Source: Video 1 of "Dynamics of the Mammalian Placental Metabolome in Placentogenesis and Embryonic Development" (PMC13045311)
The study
The authors profile metabolites and gene expression in mouse placentas from E8.5 to E14.5, then add selected metabolites to whole mouse embryos in culture to test what they do to development.

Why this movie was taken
It shows live ICR mouse embryos dissected at E7.5 and grown outside the mother (IVC, in vitro culture) in half rat serum, half CMRL 1066 medium, at 37°C and 5% oxygen. The images look like transmitted light, with no fluorescent marker. Printed labels give culture day and treatment: the first frame reads "IVC 1-Control", the last "IVC 3- 100 µM NADH". It appears to be separate labelled clips joined in sequence, not one continuous time-lapse. The paper tested 10 µM to 10 mM; its main comparisons use 10 µM. Real time per frame is not stated. A scale bar in the last frame is too small to read reliably; magnification may differ between clips.

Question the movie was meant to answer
How do the embryos look and behave on different culture days, with and without added NADH, including heartbeat, body length and yolk sac size?

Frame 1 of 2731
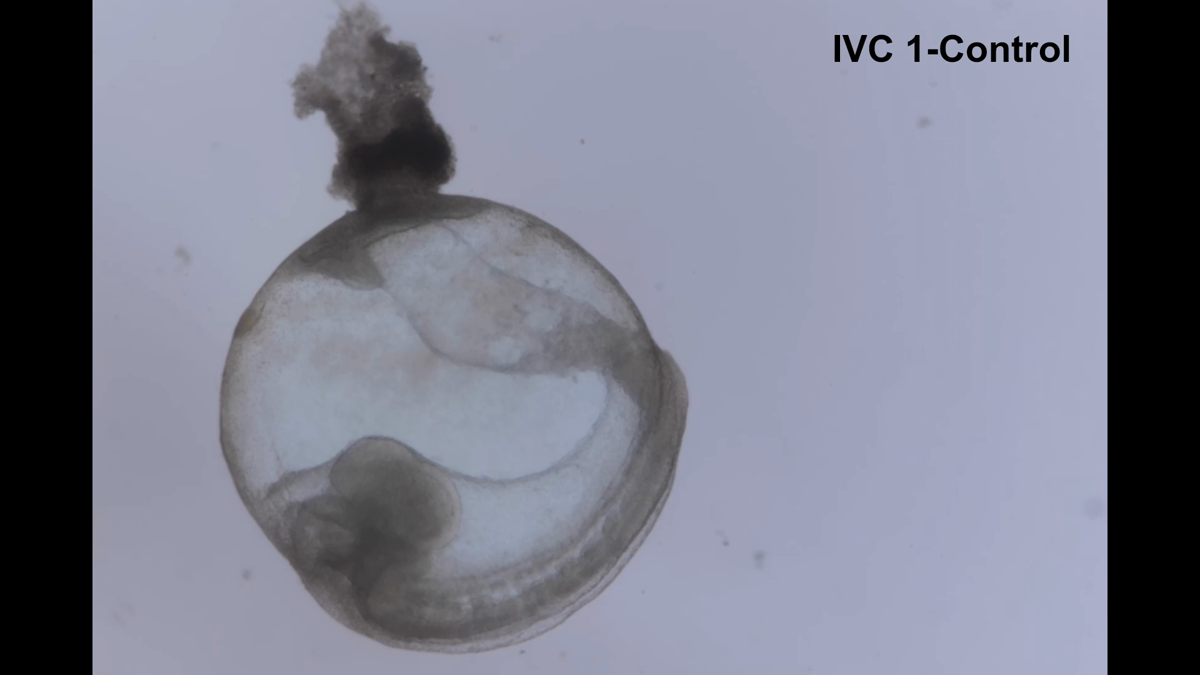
This is a whole mouse conceptus developing without a uterus, so its membranes must handle exchange with the serum-rich medium. The visceral yolk sac encloses the embryo, absorbs nutrients and, as known from other work, makes the first blood cells and vessels. The ectoplacental cone, the ragged dark tissue outside the sac, would help build the placenta in utero. The allantois grows from the tail end toward the chorion to supply the future umbilical vessels.

After one culture day, this control looks roughly like an E8.5 embryo. It has not yet turned: its back lines the inside of the curve, beneath the thin amnion, and its gut side faces outward. Rounded head folds bulge into the amniotic cavity, and paler blocks along the trunk are probably somites. The broad allantois crosses the fluid-filled exocoelom and appears to reach the chorion, though fusion cannot be confirmed. The heart probably lies beside the head, on its outer side, but one still cannot show beating. The taut, rounded sac suggests intact membranes; no clear vessel network is visible yet.

The experiment asks whether added NADH, an electron carrier in energy metabolism, alters growth and circulation. It may act after extracellular breakdown rather than by entering cells intact.

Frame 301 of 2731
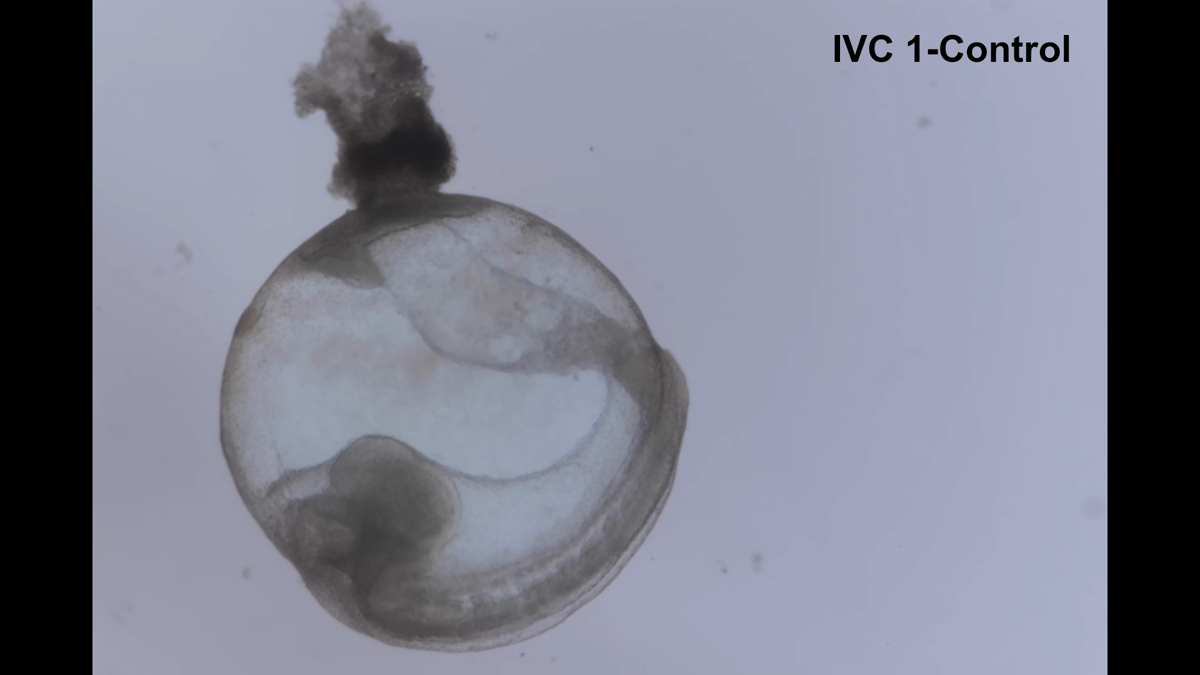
The control embryo's heart is beating. The tissue beside the head, on its outer side, contracts and relaxes in place about six times through this stretch, roughly once every 50 movie frames. Each contraction shifts heart tissue by only about 10 µm and nudges the head folds and the amnion next to them, while the rest of the yolk sac stays still. A regular, local movement of this kind is what an early heart tube would produce; drift or a focus change would move the whole conceptus. In other work the mouse heart starts at about 30 beats a minute and reaches about 60 within hours (PMC5059139), but the real speed of this clip is not stated.

Neither axial turning nor growth is visible, as expected of a short live recording, and the allantois keeps its span across the exocoelom.

The yolk sac also carries a faint brownish band around its middle, with a darker patch where its wall is seen edge-on. This is probably the belt of blood islands, where primitive red cells accumulate haemoglobin. The band does not visibly move, so the heart is beating without yet showing that blood cells circulate.

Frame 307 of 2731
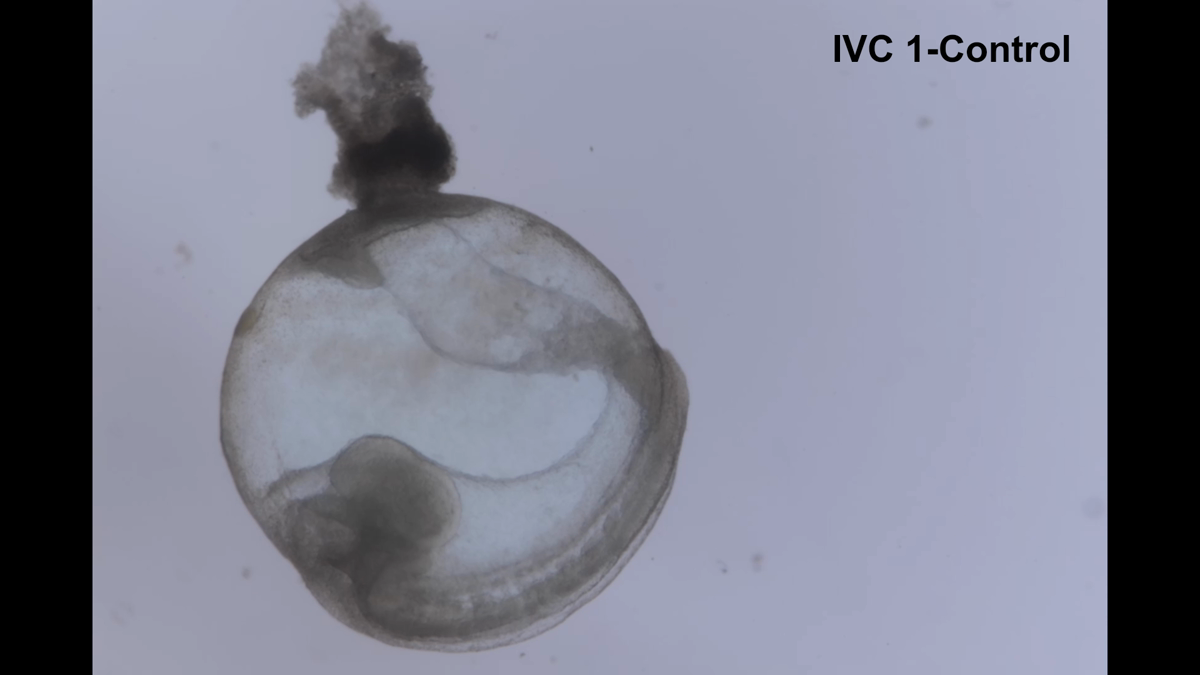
The control conceptus shows no change over these six frames, because they cover only about an eighth of one heartbeat. The contractions seen in the preceding stretch came roughly every 50 frames, and the clip renews its picture only about every six frames, so the heart is simply caught at one moment of its cycle.

The head folds, amnion and allantois keep their outlines, and the brownish blood-island band stays in place. This pause is therefore no evidence that the heart muscle has stopped.

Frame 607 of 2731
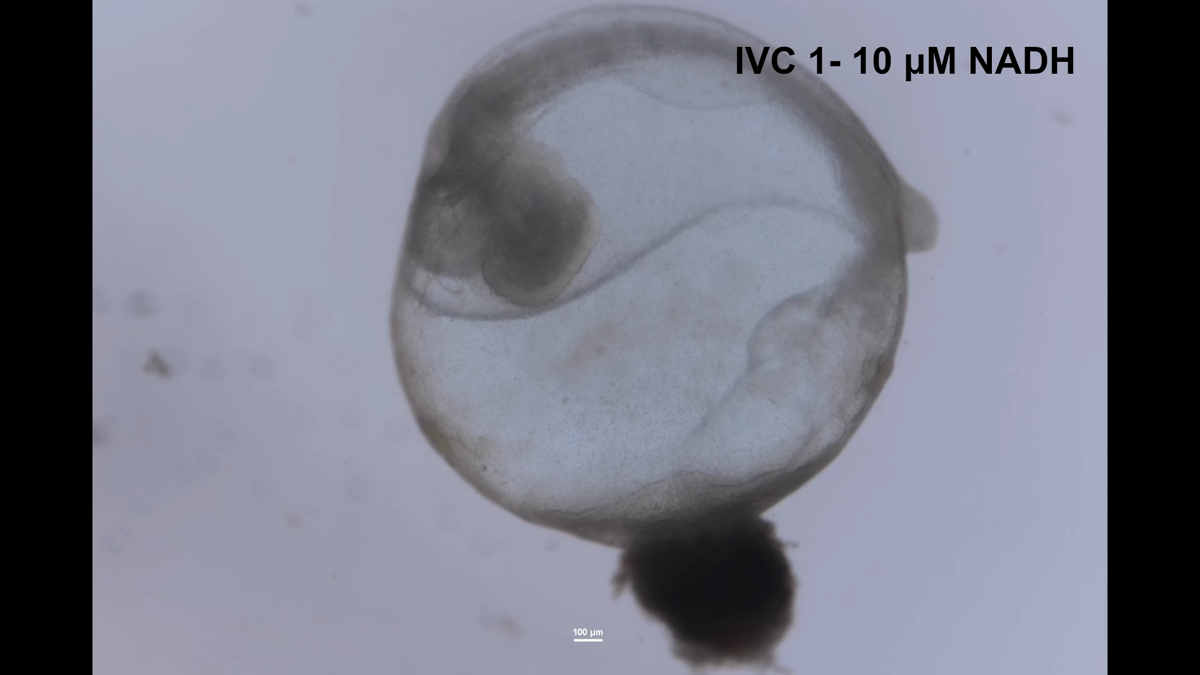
This is now a different conceptus, given 10 µM NADH for one culture day, and its heart is clearly beating. The paler tissue between head and sac wall contracts about eight times, roughly once every 37 movie frames, and tugs the head folds and amnion with it. This identifies that tissue as the heart. The control's heart contracted about every 50 frames, but one embryo per treatment cannot show that NADH quickens the beat, and the clips may differ in stage and temperature.

The embryo has reached a broadly similar stage to the control. It is still unturned, with bulky head folds inside the amnion and block-like shading along the back that is probably somites. The allantois runs from the tail end toward the chorion, though fusion is again unclear. The blunt knob at the tail end may be hind tissue bulging outward.

Brownish patches in the sac wall are probably blood islands. They do not move, so circulation is not shown. The 100 µm bar puts the sac at about 1.8 mm across, but the control clip has no bar for comparison.

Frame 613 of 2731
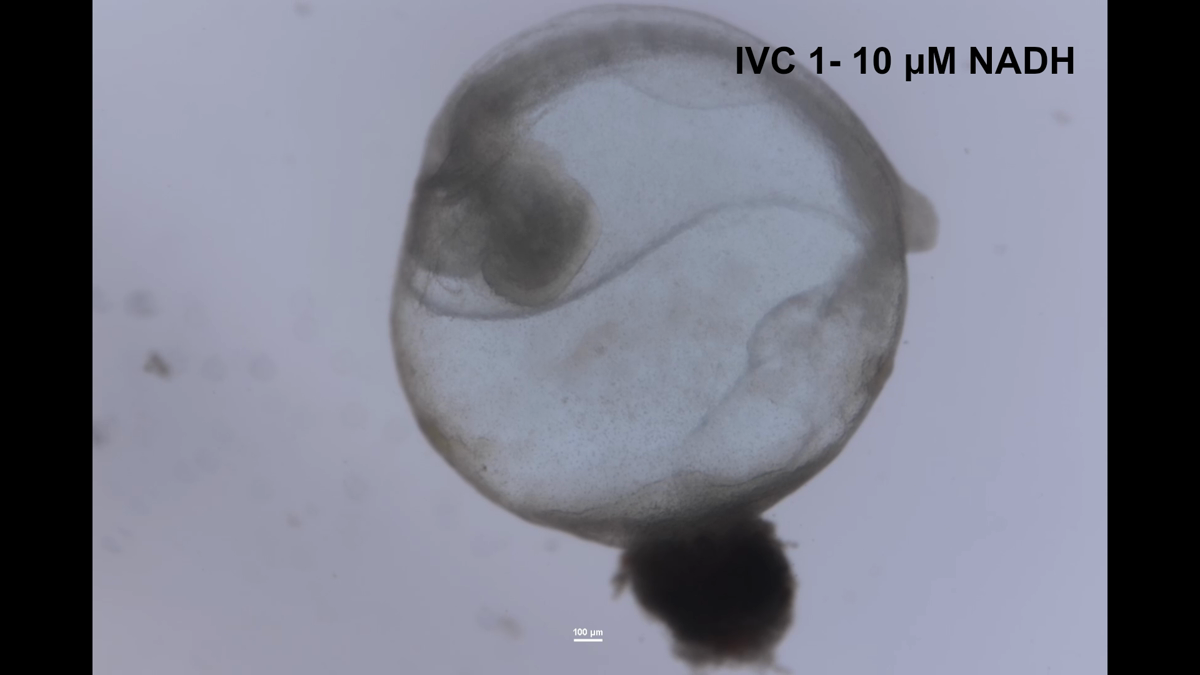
The NADH-treated conceptus shows no clear change over these six frames, which span only about a sixth of one heartbeat. Its heart was contracting about every 37 frames just before, so a slight difference in shading around the head and heart is all that a fraction of a cycle would give.

The head folds, amnion and allantois keep their outlines, and the brownish patches in the sac wall stay put, giving no sign that blood cells are moving. So short a sample adds nothing about heart rate or circulation.

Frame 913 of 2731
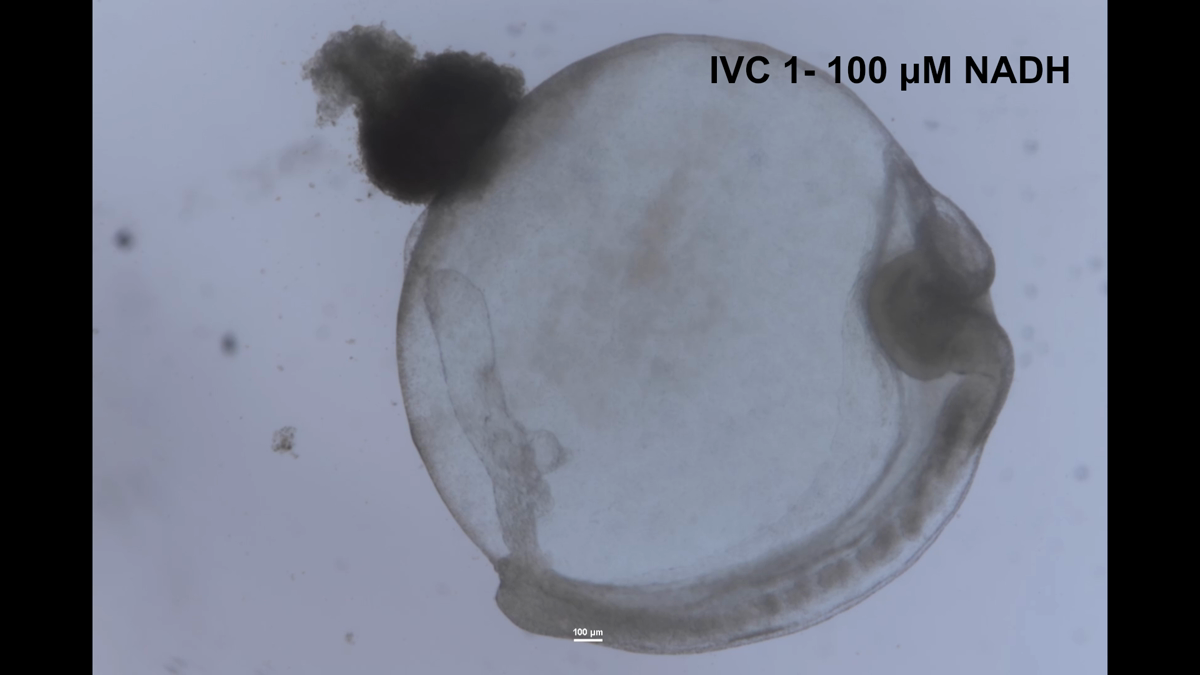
The 100 µM NADH conceptus is a third individual, and its heart is beating too. The paler bulge outside the head holds the contracting tissue, which moves about seven times through this stretch, roughly once every 43 movie frames, and rocks the head slightly with each beat. The bulge is probably the heart lying within its fluid-filled pericardial cavity. That interval lies between those of the other two day-one embryos, so these three individuals show no dose trend in heart rate.

The embryo has reached early somite stages. At least five or six separate blocks line the trunk, where mesoderm has divided into somites, the precursors of vertebrae, muscle and dermis. It remains unturned, with its back and amnion facing the cavity. Brownish patches in the sac wall are again probable blood islands, and no blood flow is evident.

The allantois rises from the tail end as a cellular stalk with a translucent, rounded tip. It seems to stop short of the chorion, so it may not have fused yet, although projection could hide contact.

By its scale bar, this conceptus is about 2.1 mm across, larger than the 10 µM example, but one embryo per dose cannot establish a dose effect.

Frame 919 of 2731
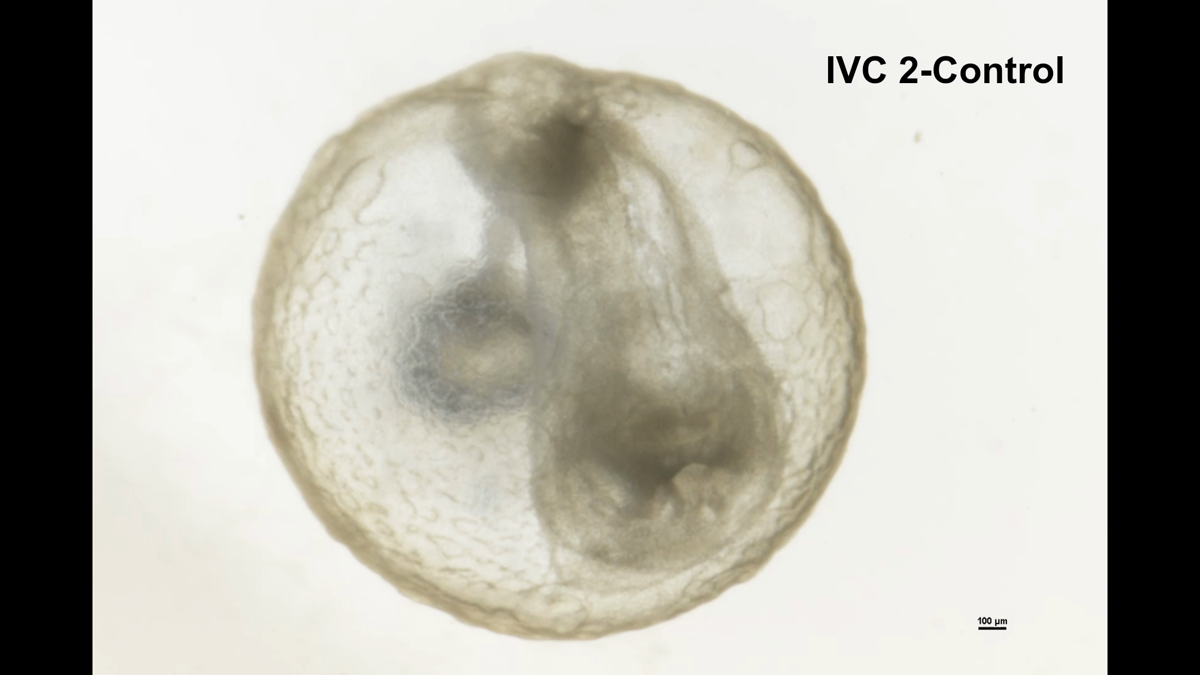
The yolk sac of this second-day control appears to have a vascular network. A mesh of fine lines covers its wall, with larger polygonal loops on one side of the embryo, where the first-day conceptuses showed only brownish patches. This is probably the primary capillary plexus. In other mouse work, blood-island endothelium links into such a honeycomb, and flow from the heart then remodels it into larger vitelline vessels (PMC4138559). I see no clear large trunk vessels, so remodelling may be at an early stage, and wrinkling of the sac wall could add to the pattern.

This is a separate clip, so the change was not watched happening. The embryo lies in a different orientation, its bulky, folded end probably the head inside the amnion, so turning cannot be judged. A dark, ragged ring with a pale centre hangs from a stalk near the other end of the embryo. It could be a swollen, unfused allantois, or the ectoplacental cone seen end-on through the sac. The sac is about 2.1–2.2 mm across, close to the first-day 100 µM example, and one frame cannot show a heartbeat.

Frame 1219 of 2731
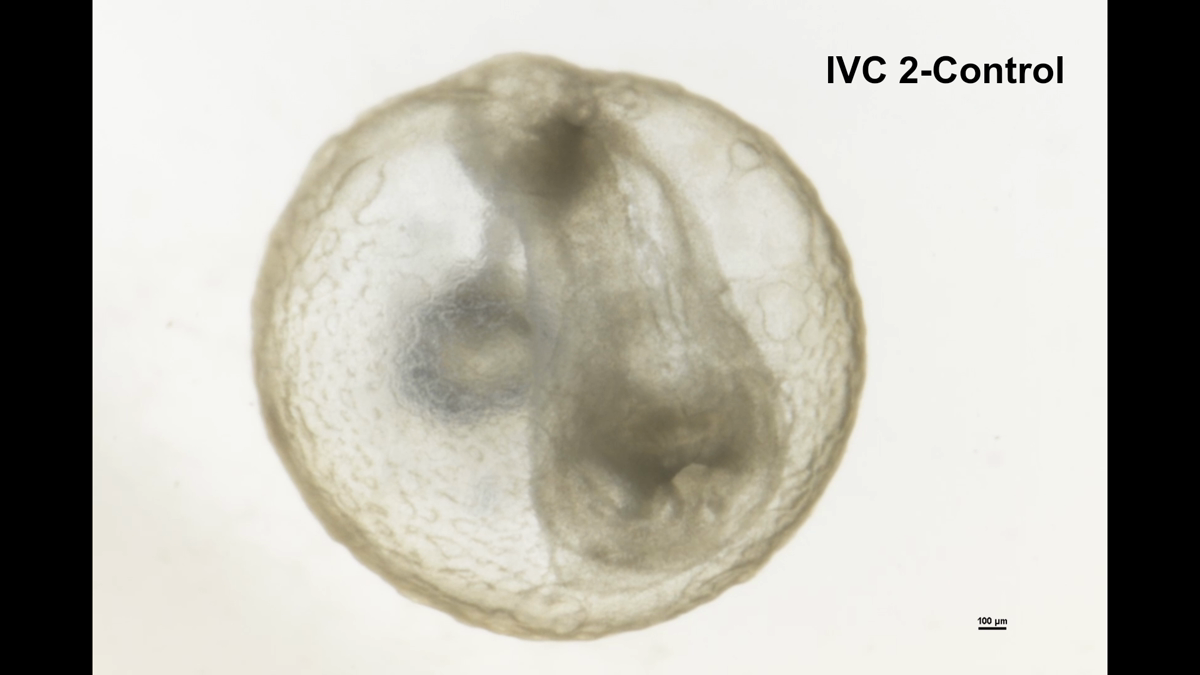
The control's heart is beating, about eleven times in this clip, or once every 27 movie frames or so. That is nearly twice as often as in the first-day control, if both clips play at the same speed, and it fits other work in which the mouse heart beats faster as it matures (PMC5059139). The strongest movement lies in the pale lobes at the embryo's rounded end, beside the dense core, so the heart is probably there. Each contraction pulls on the surrounding head tissue and amnion, while most of the yolk sac barely moves, so neither drift nor focus can explain it.

The vessel mesh in the sac wall keeps its pattern. This suits a capillary plexus, because remodelling by fusion and pruning of vessels takes hours, but it could equally suit wrinkles in the wall. No blood cells can be followed through the loops, so the heart is working without the frames showing whether it drives circulation in the yolk sac.

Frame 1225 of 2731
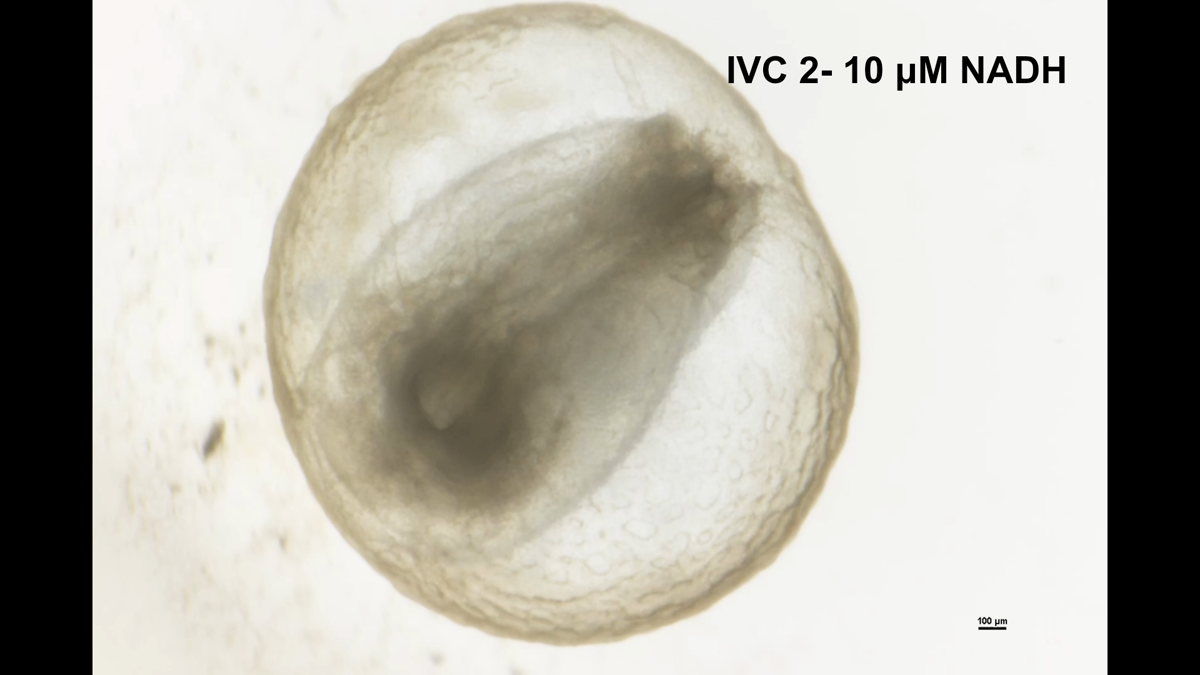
This is a separate second-day conceptus, cultured with 10 µM NADH, and its yolk sac has probably built a capillary plexus like the control's. Fine polygonal loops cover part of the wall, and faint brownish patches elsewhere suggest clustered blood cells. No large vitelline trunk vessels stand out, so flow-driven remodelling is probably not far along.

The embryo stretches across the cavity within a smooth membrane, probably the amnion. Its dense, rounded end is likely the head, with folds surrounding a pale pocket that could be the neural groove or foregut. The dark, ragged tissue at the other end may combine tail, allantois and placental attachment. Turning cannot be judged.

The sac measures about 2.1–2.3 mm, close to the control's 2.1–2.2 mm, which gives no evidence of a dose effect. One frame cannot show beating.

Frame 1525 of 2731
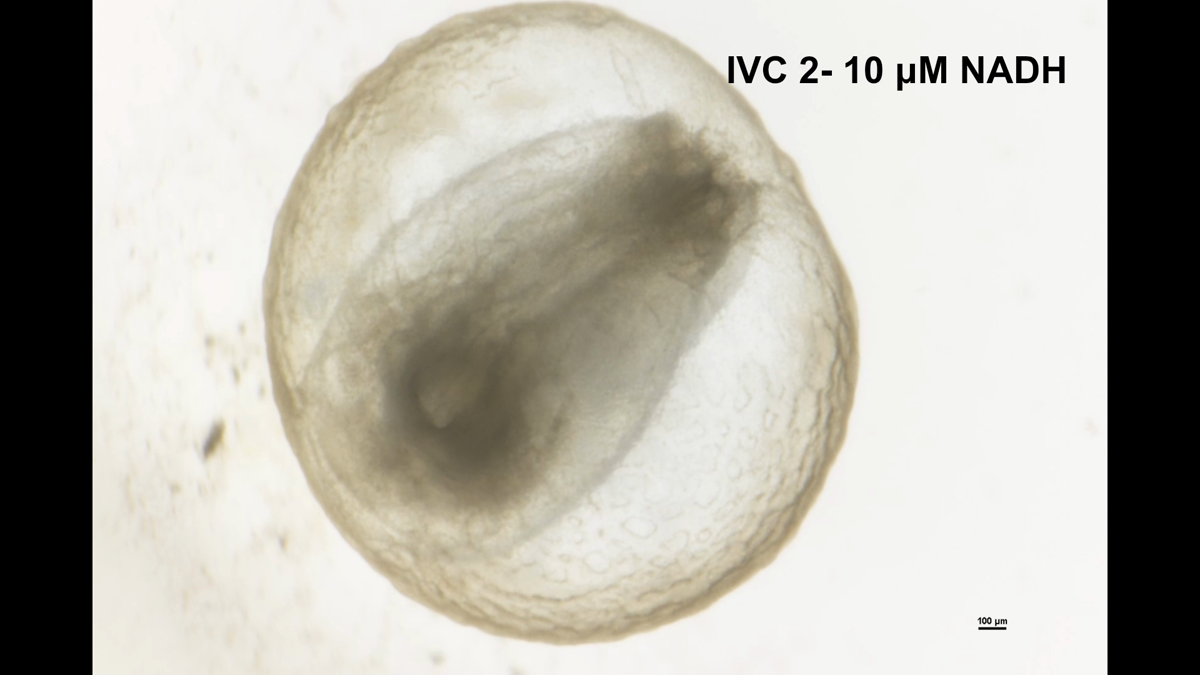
The heart of this 10 µM NADH conceptus is beating fast. The tissue between the dense head end and the sac wall contracts about 20 times in this clip, roughly once every 15 movie frames, close to twice as often as in the second-day control. The clip renews its picture only about every six frames, so so quick a beat is barely resolved and the true rate could be higher still. One embryo cannot show that NADH caused the faster rhythm; a more advanced heart or a warmer dish would do the same.

The beating region lies beside the pale pocket, not in it. The pocket hardly changes apart from a very slight, slow dimming, which leaves neural groove or foregut as its more likely identity. A faintly brownish area lies within and next to the moving tissue, perhaps blood in or near the heart.

The yolk sac outline, its mesh of loops and the probable amnion hold their positions. The brownish patches in the sac wall and the short brown streak beside the head show no clear displacement, so circulation remains undemonstrated.

